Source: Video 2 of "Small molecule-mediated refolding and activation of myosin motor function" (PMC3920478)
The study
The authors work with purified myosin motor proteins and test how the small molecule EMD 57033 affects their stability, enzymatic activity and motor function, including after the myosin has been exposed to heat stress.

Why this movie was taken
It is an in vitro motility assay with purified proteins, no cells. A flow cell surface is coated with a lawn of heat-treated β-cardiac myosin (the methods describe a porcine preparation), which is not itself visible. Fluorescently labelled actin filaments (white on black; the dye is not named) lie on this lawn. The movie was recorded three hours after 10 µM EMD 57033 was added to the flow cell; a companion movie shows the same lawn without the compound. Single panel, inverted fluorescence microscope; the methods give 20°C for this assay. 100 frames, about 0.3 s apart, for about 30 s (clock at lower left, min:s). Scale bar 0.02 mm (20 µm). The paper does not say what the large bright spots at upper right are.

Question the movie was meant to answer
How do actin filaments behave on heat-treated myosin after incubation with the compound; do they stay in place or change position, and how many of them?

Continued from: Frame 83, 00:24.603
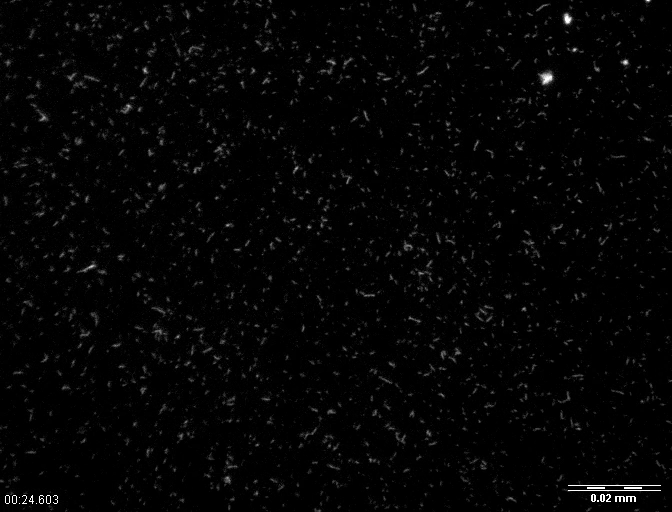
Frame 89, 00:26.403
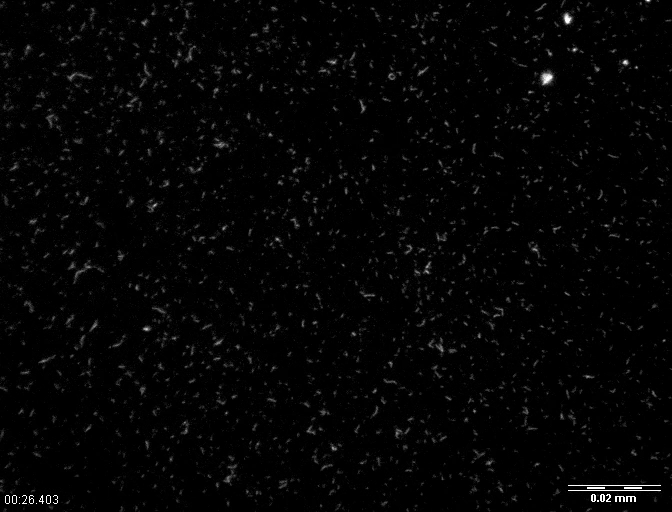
The heated β-cardiac myosin lawn keeps moving short actin filaments in mixed directions, while the aligned lower-left bar comes apart again. The bar holds its form for about 0.3 s, begins to bend, and by 0.9 s has spread into a shallow, branched arch of roughly 6–7 µm at nearly the same site. Its parts are dimmer than the bar was, which fits overlapping filaments that had lined up and now diverge around a shared contact. The left tip curves onto a new course, as expected if working heads pull each free part along its own path.

Just below, the small hook straightens into an oblique strand over the second half of the interval and shifts about 1.5 µm along its new direction. Once separated from its companion, it glides like a single driven filament.

Near the top, two or three short filaments meet during the first second, and a small ring about 1.5 µm across appears at the end. It may be one filament bent round by working heads or several lying head to tail; one frame cannot confirm circling.

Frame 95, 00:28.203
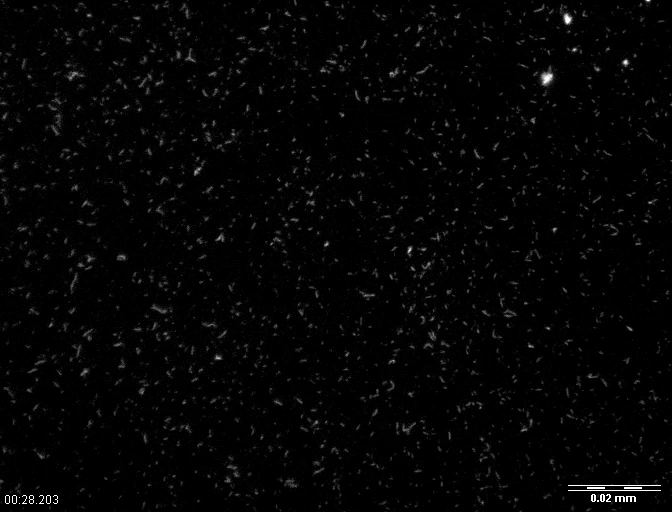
The heated β-cardiac myosin lawn keeps moving short filaments in mixed directions, while three slow or held groups on the left rearrange differently within 1.8 s. The branched lower-left arch gradually pulls apart: its left leg steepens and by the end lies as a separate strand of about 4 µm, with a compact cluster beside its upper end. Independent drive on overlapping filaments would produce this, the longer one sliding away from the shorter; severing at a hold is less likely but not excluded.

The compact group at upper left instead opens from about 0.9 s, and its pieces line up with a neighbouring cluster into a wavy, upright chain of roughly 6 µm. Gaps between the pieces suggest several filaments, not one drawn out. Above it, a filament that has run into a long-held bright piece keeps advancing at its rear, by about 1–1.5 µm, while its front stays. The 5 µm wave they form folds into a star-like knot, consistent with working heads pushing against a hold.

The small ring near the top opens within 0.6 s and ends as a compact piece at the same place, so sustained circling is not supported.

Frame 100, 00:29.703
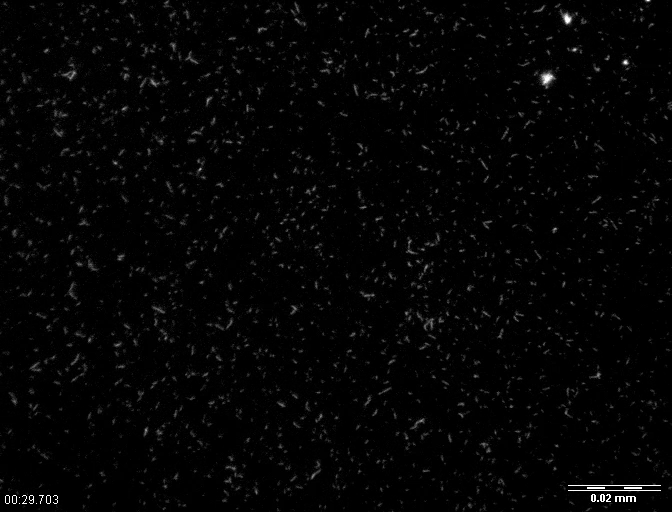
The heated β-cardiac myosin lawn is still moving short filaments in mixed directions as the recording ends, so enough heads keep cycling ATP to drive actin. The typical advance is still about 1 µm per 1.5 s, nearly the same as at the start, so motility has not visibly faded over 30 s.

Just right of mid-field, a compact bright piece holds its form for about 0.3 s, lengthens, and by 0.9 s has opened into an L-shape at nearly the same site. Working heads probably draw actin out from a local hold, although overlapping filaments separating would look similar. A few micrometres away, a horizontal filament of about 3 µm stays put throughout.

At upper left, the wavy chain from my last note breaks up into separate clumps near its old site, as expected of several filaments.

Overall, motors are active across much of the lawn: about four in five followed filaments move, and the rest are restrained locally and often only for a while. In the companion movie without the compound, nearly all filaments stay in place, which supports a role for EMD 57033, although the pair does not control for the three-hour wait by itself.

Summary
Surface-bound β-cardiac myosin heads bind actin, pull, and release on ATP, so each filament should glide along its own polarity. Heads that bind without cycling, or other sticky contacts, would hold it back. Within the first 1.5 s, many short filaments shift in all directions while the bright spots stay fixed, which argues against drift or flow. Their paths are persistent and mostly along their own axis, as in gliding. A typical filament covers about 0.7 µm/s, the fastest 1.5–2 µm/s, and this hardly changes to 29.7 s.

Other filaments are held, some only for a while. A 2 µm filament on the left glides in, holds from about 6 to 18 s, then leaves at nearly 2 µm/s (19.5–21 s). A mid-field filament slides, then is caught from about 11 s on. A long lower-left filament travels about 8 µm between 12 and 19.5 s, folding when its front stalls and its rear comes on (14–15 s, 18–19.5 s) and straightening when the front moves again. Many other odd shapes are short filaments meeting and parting. Motors and local restraints therefore coexist throughout.

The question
Largely answered. Three hours after EMD 57033, most filaments change position on the heated myosin: about four in five of those followed move more than 0.3 µm in 1.5 s. Across the frames at 0, 6.3, 13.5, 21.3 and 29.7 s the arrangement is almost entirely different, while filament number falls only slightly as the dye fades. A minority stays: a filament of about 3 µm at lower left and actin at a site in the upper left appear in all five frames, and some 60–70 sites keep actin almost throughout. In the companion movie without the compound, about 95% of followed filaments stay within 0.3 µm, and some 700 places keep their actin. The mobile fraction is approximate, because fast and crowded filaments are lost more often. The pair supports the compound as the cause but does not include an untreated lawn known to have waited three hours.

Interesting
1. Some 60–70 sites hold actin for nearly the whole 30 s amid moving neighbours. They could be unrecovered heads or non-myosin stickiness. Persistence is fairly certain, its cause is not. In other motility assays, blocking dead heads with unlabelled actin raises the motile fraction (PMC6494787). Test: add that step here, or compare unheated myosin and a myosin-free surface.

2. Some filaments alternate between gliding and holding (about 6 and 18 s on the left, 11 s in mid-field, repeatedly at lower left), suggesting that restraints can be released or overpowered. One long hold ended just after a passing filament touched the held one. Moderately sure of the alternation, unsure of that trigger. Test: track sparse filaments while varying ATP, or mix known fractions of inactive heads into unheated myosin and compare pause durations.

3. Filaments are mostly 1–2 µm here, about a third shorter than on the companion lawn, where filaments above 3 µm are far commoner. Motors pulling against holds are known to fragment actin in such assays (PMC7948409), but a different actin preparation or shear would do the same, and no break was resolved here. Low confidence. Test: measure lengths from actin's arrival onward with and without ATP, using sparse filaments and faster imaging.

